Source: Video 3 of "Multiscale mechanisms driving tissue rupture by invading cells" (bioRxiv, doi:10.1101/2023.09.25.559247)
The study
The authors place clusters (spheroids) of human ovarian adenocarcinoma cells (OVCA433) on a confluent monolayer of human mesothelial cells (ZT line, from a benign pleural effusion), as a model of ovarian tumour invasion of the mesothelium. They combine live imaging, force measurements, perturbations and modelling to study what the tumour cells and the mesothelial layer each do.

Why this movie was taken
To follow myosin-II and cell-cell contacts in mesothelial cells beneath a spheroid. The mesothelial cells express E-cadherin-tdTomato (red, cell-cell adhesion) and myosin regulatory light chain-GFP (green, myosin-II). The top-right inset is brightfield and shows the spheroid, which is not labelled in the colour channels. No drug or knockdown treatment is stated for this movie. Live spinning-disk confocal imaging, one frame every 3 min; printed clock 0 to 222 min. Scale bars are drawn in both views; their length is not stated for the movie (5 µm in the related figure). A blue arrow in the first frame is not explained.

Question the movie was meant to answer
Do myosin-II signal, cell shape and cell-cell contacts in the mesothelium change while a spheroid sits on it, and if so where and when?

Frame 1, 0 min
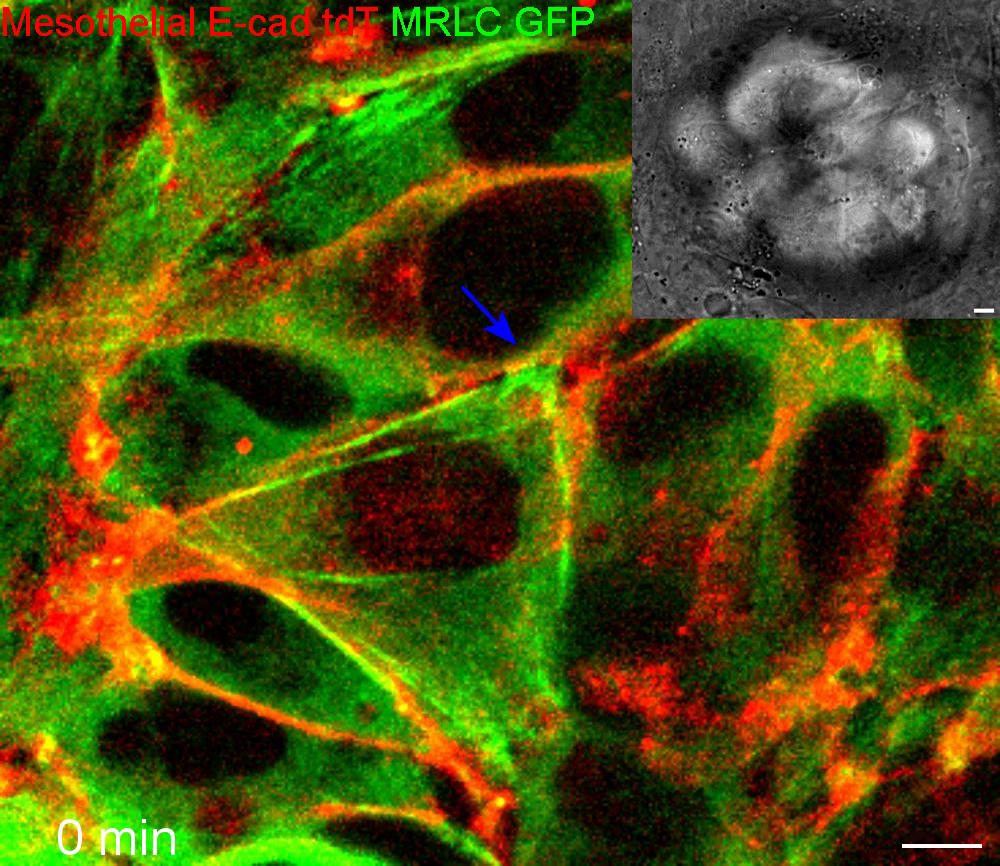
The mesothelium is a thin sheet of flat cells lining the body cavities, and ovarian tumour clusters must get through it to reach the tissue beneath. Its cells are held together by cadherin junctions coupled to actin, on which myosin-II pulls. Tension shared across junctions normally keeps such a sheet closed, but excess or uneven pulling can deform cells or strain their contacts. The experiment asks whether myosin-II, shape and adhesion change in the cells beneath a spheroid.

At the start the layer is continuous, with no obvious gap. E-cadherin outlines most cells, as narrow lines at some borders and as broad patches at others, probably where membranes overlap or meet obliquely. Myosin-II is already uneven. A roughly triangular cell in the middle carries it in cables along its straight borders, which converge on an E-cadherin-rich corner, and in fibres flanking its nucleus; such straight edges suggest tension, though shape alone does not measure force. A cell above has stress-fibre-like bundles, while others hold mostly diffuse myosin around dark nuclei that exclude it. In brightfield, the spheroid is still a thick, lobed cluster. With no spheroid-free period filmed, this myosin pattern could predate contact or be an early response to it.

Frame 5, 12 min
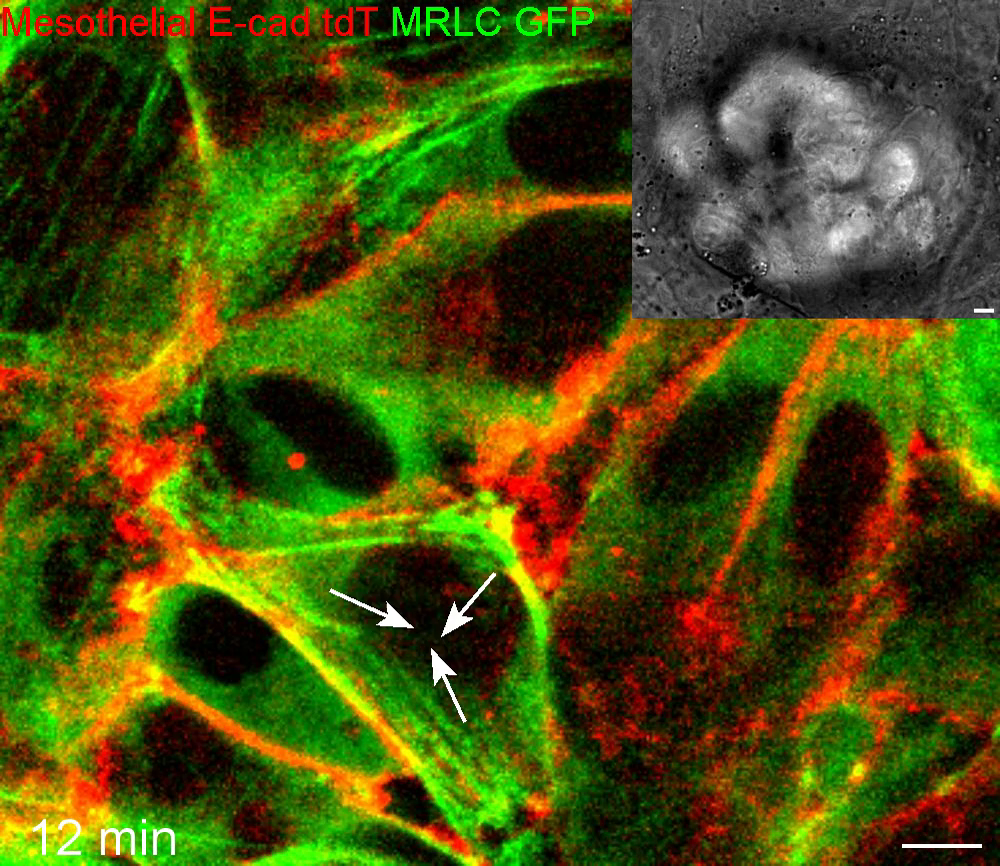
The triangular cell is contracting, and its own myosin-II is the likeliest driver. Myosin condenses along its lower-left border and at the corner beside the upper neighbours, and parallel fibres build up in its lower part. For the first 9 minutes that corner holds its place while the share of the cell with very bright myosin doubles, from about 5% to 11%. Total myosin signal hardly rises, so existing myosin is probably gathering into cables. Between 9 and 12 minutes the corner pulls sharply inward and rounds off, leaving the cell about a sixth smaller than at the start. The nucleus shifts toward the lower part of the cell. Nuclei farther along the layer barely move, so this is local rather than drift.

The contact strains before it yields. A small dark pocket edged by E-cadherin opens between the corner and its right-hand neighbour by 6 minutes and lengthens by 9. After the collapse, broad E-cadherin with tiny dark spaces fills the vacated area, probably stretched, folded or overlapping membrane rather than new adhesion. No large hole opens, and the neighbour above is drawn in behind the retreating border, so force is probably passing through what remains.

Myosin gathers before the fast shortening, which fits active contraction, though pushing by neighbours or the spheroid cannot be excluded. The spheroid remains a thick cluster with only slight rearrangement of its lobes.

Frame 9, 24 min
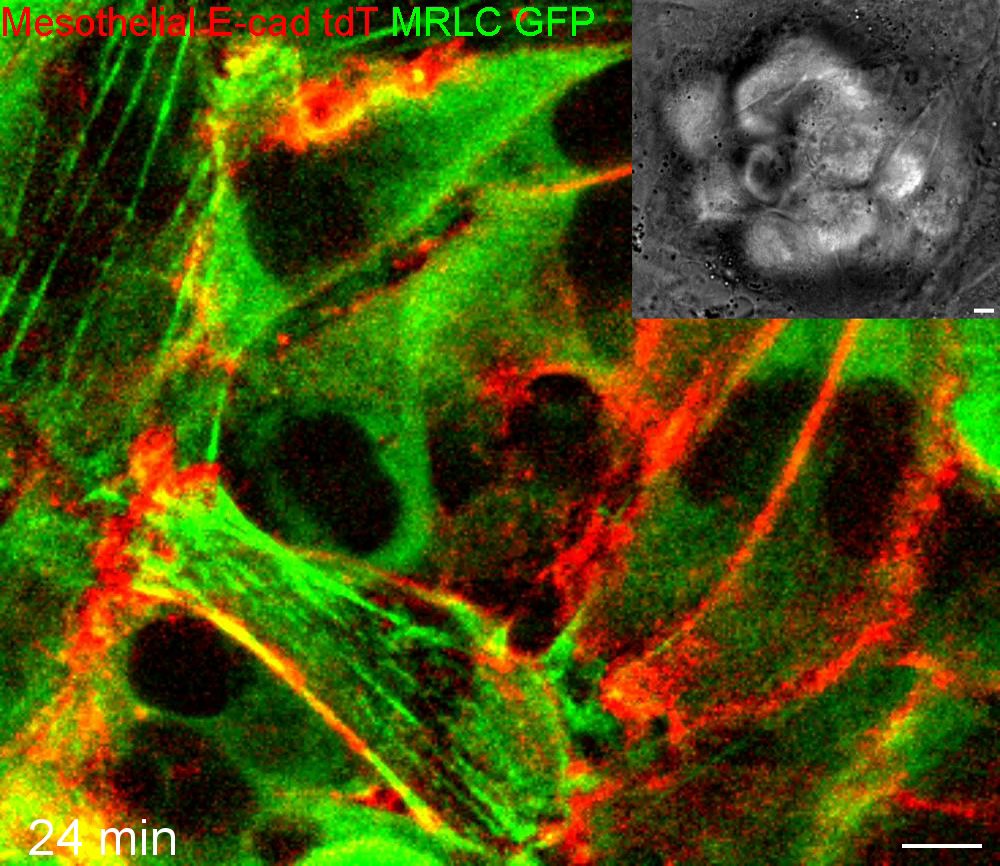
The triangular cell finishes shrinking and becomes a narrow band, and strain now shows at its contacts. It loses about a quarter of its starting area, almost all of it by 15 minutes; its upper border swings down toward the opposite side by 18 and the dark nuclear area narrows. Afterwards area holds while myosin forms a dense parallel array along the cell's long axis. Such bundles would pull most strongly lengthwise, yet the cell mainly narrows, so cortical tension or outside pushing probably contributes. A shift toward the basal plane could also expose more fibres.

The area the corner vacated is left as a thin zone of fine E-cadherin strands with little myosin, probably stretched membrane still bridging the neighbours. The upper neighbour's nucleus follows the retreating border, supporting force transfer. Within this weakened zone, a small dark pocket bounded by E-cadherin appears at the retracted corner by 18 minutes and enlarges; a second opens farther up by 21. A dark slit also splits a border higher in the layer. These may be early junctional gaps, but unlabelled tumour protrusions or out-of-focus membrane could look alike. The spheroid's lobes rearrange without obvious spreading.

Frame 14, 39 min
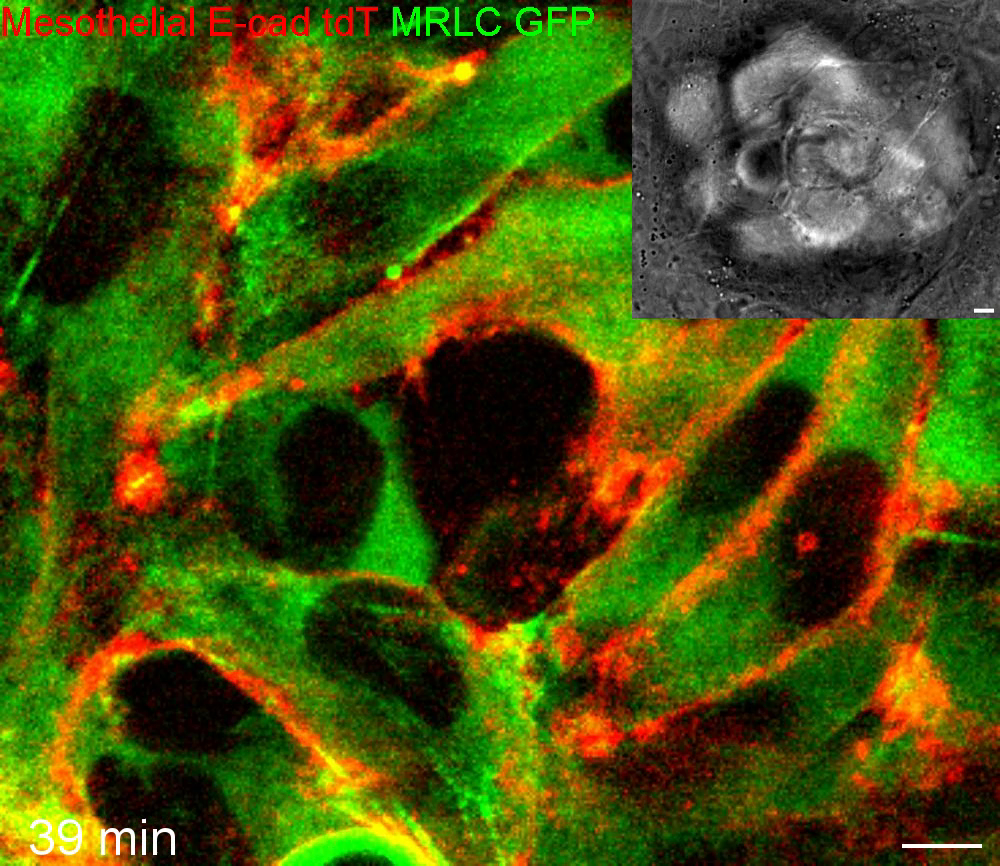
A rounded opening has probably formed in the mesothelium beneath the spheroid as contacts or membrane give way. Of the two pockets noted earlier, the upper one grows, while the lower one at the retracted corner fills back in by about 30 minutes. Growth is modest until 30 minutes, then fast: by 36 minutes the pocket merges with the dark strip beside the upper neighbour, and by 39 it is wider than a nucleus. Both labels are nearly absent inside it, though the strand-filled zone still spans the part nearest the triangular cell. E-cadherin collects along the ragged upper and right edges, probably as retracted, folded membrane, and no continuous myosin ring suggests purse-string closure. An unlabelled tumour cell could be wedged there: in brightfield, which shows the same field at smaller scale, a sharp curved edge lies along the opening's left side by 39 minutes. The spheroid as a whole does not yet spread.

Myosin fibres fade in the triangular cell, whose nucleus reappears, but also in the upper-left cell, so a shift above the basal plane may explain this better than relaxation. It could also exaggerate the opening. The slit higher in the layer stays narrow.

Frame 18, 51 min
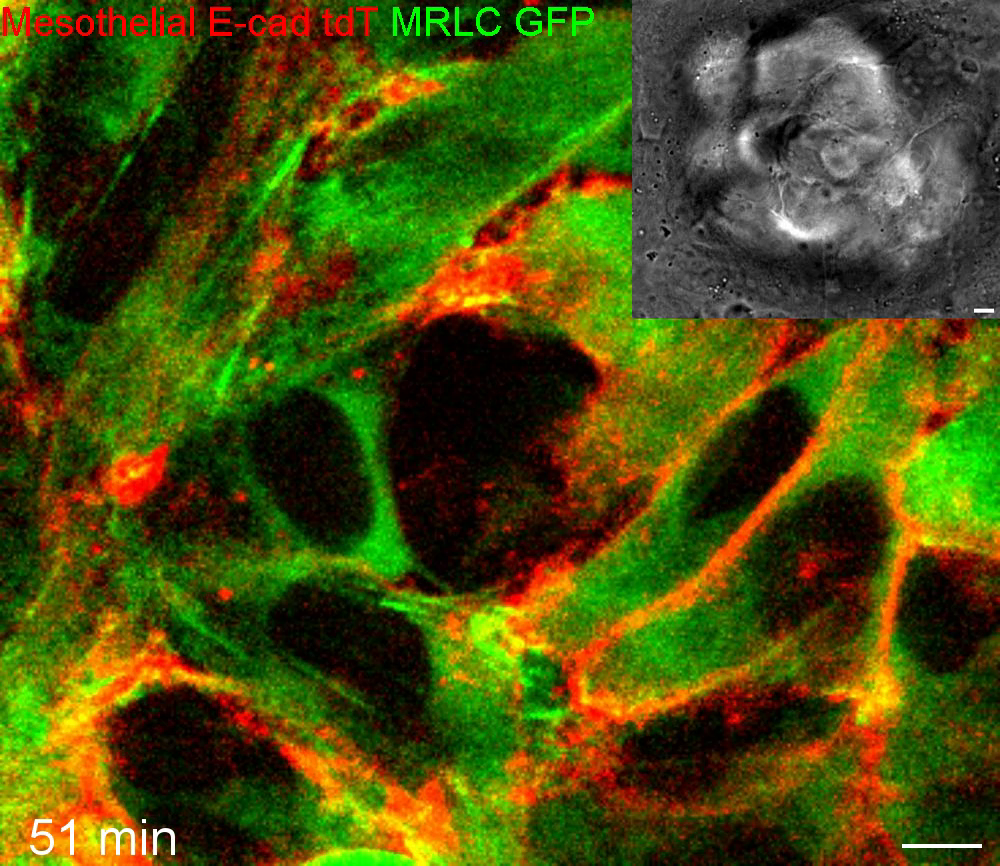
The opening beneath the spheroid persists and changes shape more than it grows, so its fast phase has ended for now. The membrane-like E-cadherin material across its lower part thins, leaving a more uniformly dark, tall space that reaches down to the myosin-rich corner, while faint label still overlies its lower right side. The cell to its left is squeezed: its nucleus turns into an oval beside the opening and the wedge of cytoplasm between them narrows to a strip. This smooth, bulging edge fits an unlabelled tumour cell pressing in better than passive retraction, though tension along the rim could also shape it. Still, no continuous myosin ring forms.

Farther right, patchy E-cadherin resolves into narrow, continuous lines by 48 minutes and one border straightens, so adhesion is not being lost everywhere. These contacts may be tightening, or their walls turning more upright. Myosin fibres reappear in the upper-left cell and in the cell below the opening, either as renewed assembly or as a focal shift toward the base. The brightfield spheroid rearranges only slightly.

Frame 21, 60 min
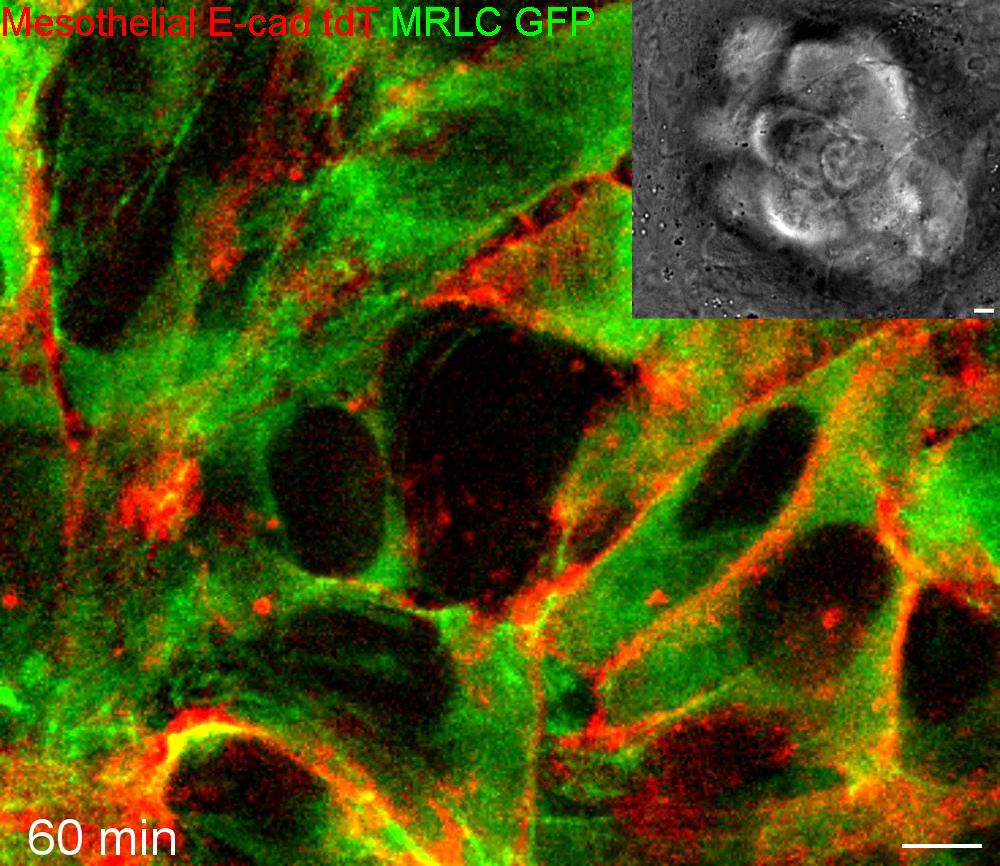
A second mesothelial cell, at the lower left, now appears to contract at its upper border. Its E-cadherin-marked corner is pointed at 54 minutes. By 57 myosin-II has concentrated along the inner side of that border, with a thin strand still tethering the tip to the layer above. By 60 the border has retreated into a smooth arc, E-cadherin banked just outside it, a shift larger than the slight drift of the whole layer. This resembles the triangular cell's earlier myosin build-up and corner rounding, though here myosin and movement are hard to separate in time. No clear gap opens, so this contact probably holds.

The first opening persists, enlarging only slightly as its remaining lower-right label recedes. The strip between it and the left neighbour's nucleus thins almost to nothing, consistent with continued pressing. Fine myosin arcs appear at its upper left, but no complete ring forms. Below it, the myosin-rich corner disperses while patchy E-cadherin resolves into a long continuous line, suggesting an intact contact beside the damage, or one reoriented into focus.

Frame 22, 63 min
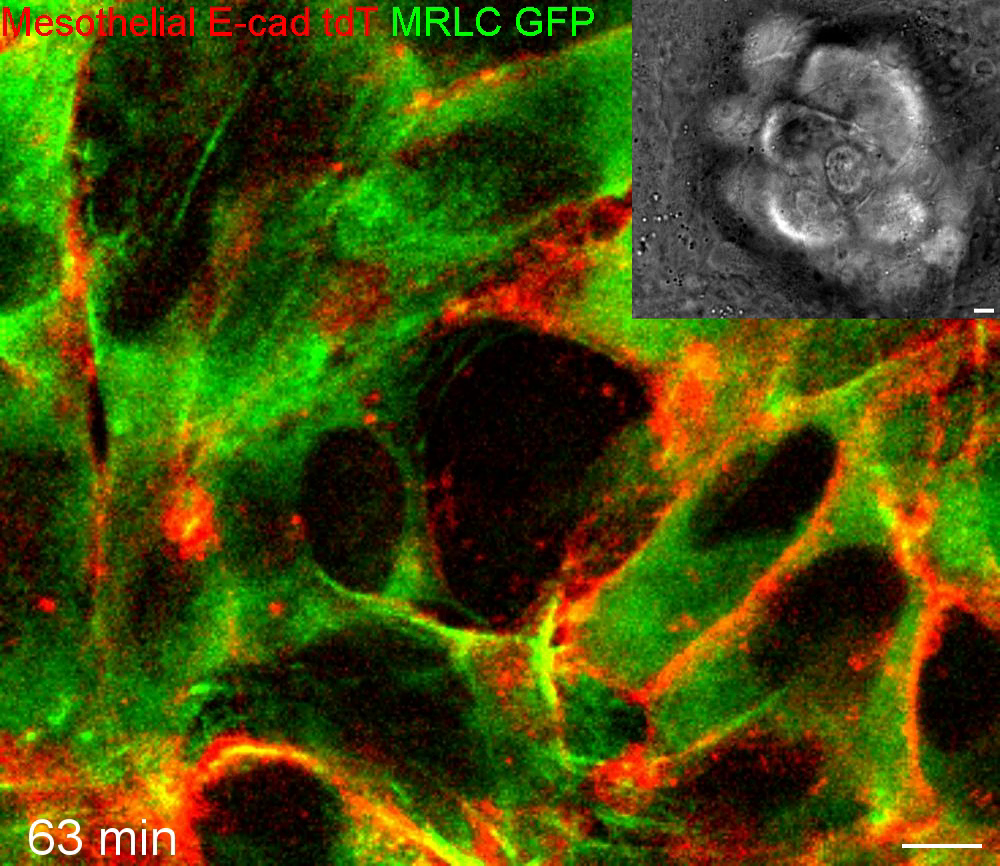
Myosin-II reassembles at the cell corner just below the opening, so the dispersal noted at 60 minutes was brief. Within 3 minutes a dense myosin focus condenses on what had been a thin line there. A myosin band along the opening's lower-left rim now runs almost continuously into it, with E-cadherin borders radiating from the other side. This looks like a contractile hub loading the junctions around it, though it is not a purse-string: myosin marks only part of the rim, and the opening barely changes size.

Next to the hub, the tapered ends of the two elongated cells withdraw farther than their nuclei drift with the layer. The small compartment between them and the hub widens and rounds, still edged by E-cadherin. Their ends may be contracting or being pushed aside; no new hole is clear there. A narrow dark slit also appears along the far-left border, possibly a small junctional separation. The spheroid's lobes shift only slightly.

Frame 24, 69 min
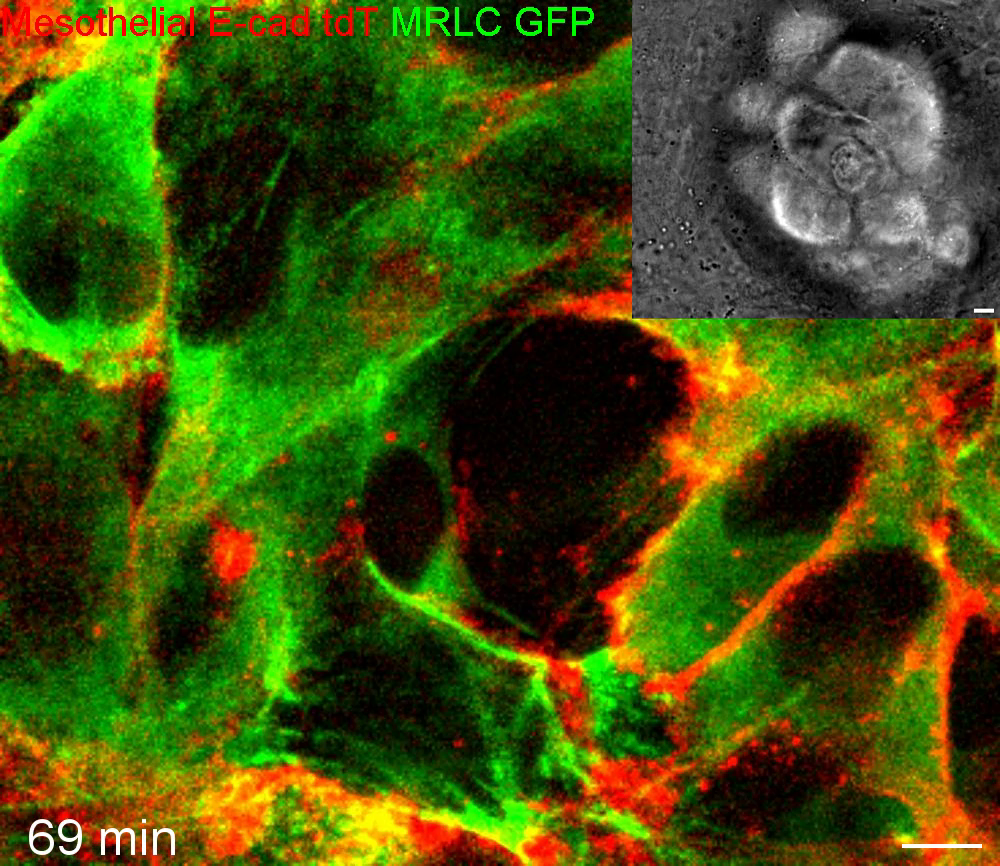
A third mesothelial cell, at the upper left, now appears to be contracting. Its lower border thickens with myosin-II by 66 minutes, and by 69 myosin wraps most of its visible cortex and its underside is a smooth arc. The slit noted at its lower corner widens over the same interval, so contraction is probably straining that contact, though an unlabelled tumour protrusion could also occupy the gap. The left-hand cells move toward the opening farther than the layer and spheroid drift together, and the nucleus on the opening's left narrows further, consistent with sideways compression by pulling or pushing.

At the hub, the junction to the nearer elongated cell gives way: its blunt, E-cadherin-rich tip pulls back by 66 minutes and the opening extends into the space. Myosin accumulates in the compartment below. Myosin build-up preceding separation fits contractile rupture, without proving it. The lower-left nucleus becomes obscured by patchy label, possibly from cell overlap or a focal shift.

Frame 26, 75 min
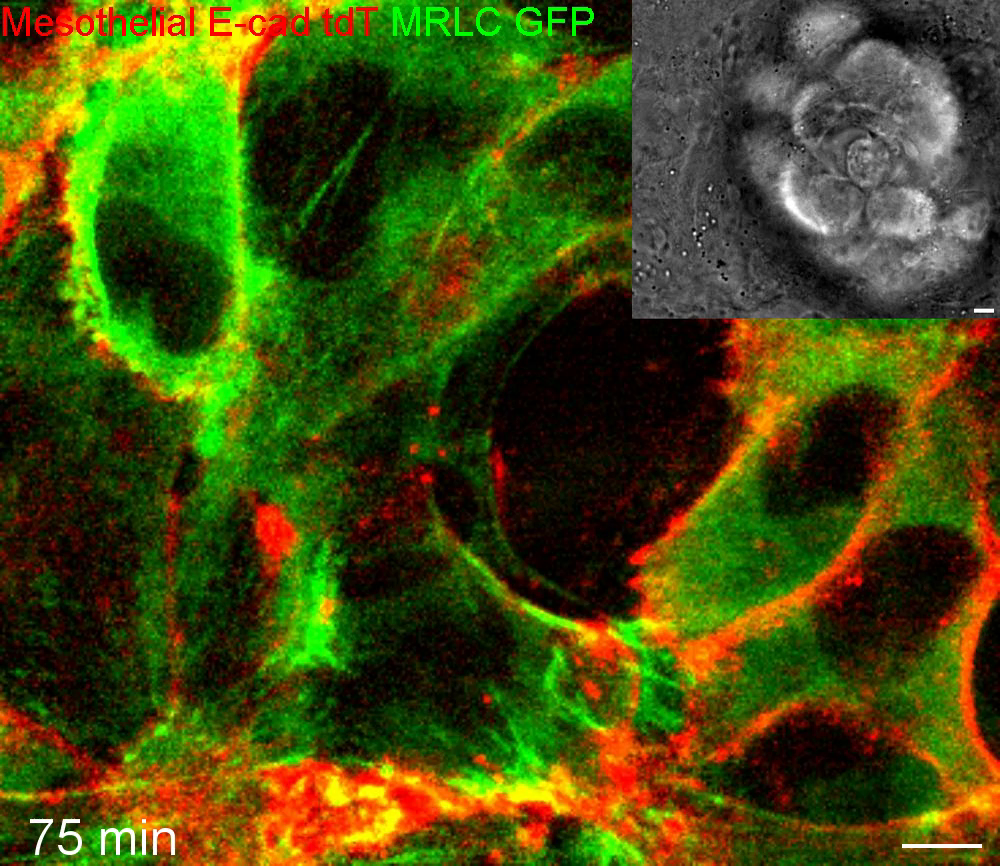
The third contracting cell, at the upper left, now has a thick myosin-II cortex on every visible side, and its lower end tapers as it moves toward the opening. It shifts farther than the cells below it, so whole-layer drift alone does not explain this. E-cadherin is ragged outside its outer edge, beside a dark strip that may be a strained contact. The slit at its lower corner is still open at 72 minutes, with a myosin spot on one edge, but by 75 a myosin-rich process fills most of it. That separation therefore seems reversible, through contraction, cell overlap or a tilt in focus.

The main opening enlarges moderately: its visible dark area rises by about a sixth, much of it because residual label at the lower right clears, and its recent downward extension rounds off above the hub. In brightfield, a small round body now lies in sharp focus within the opening's outline, possibly a spheroid cell settling into it. The left neighbour's nucleus shrinks to a small sliver, either squeezed further or displaced out of focus. Thin myosin arcs follow the smooth left rim, while the opposite edge bears E-cadherin spikes, possibly retraction fibres. This asymmetry still argues against a purse-string.

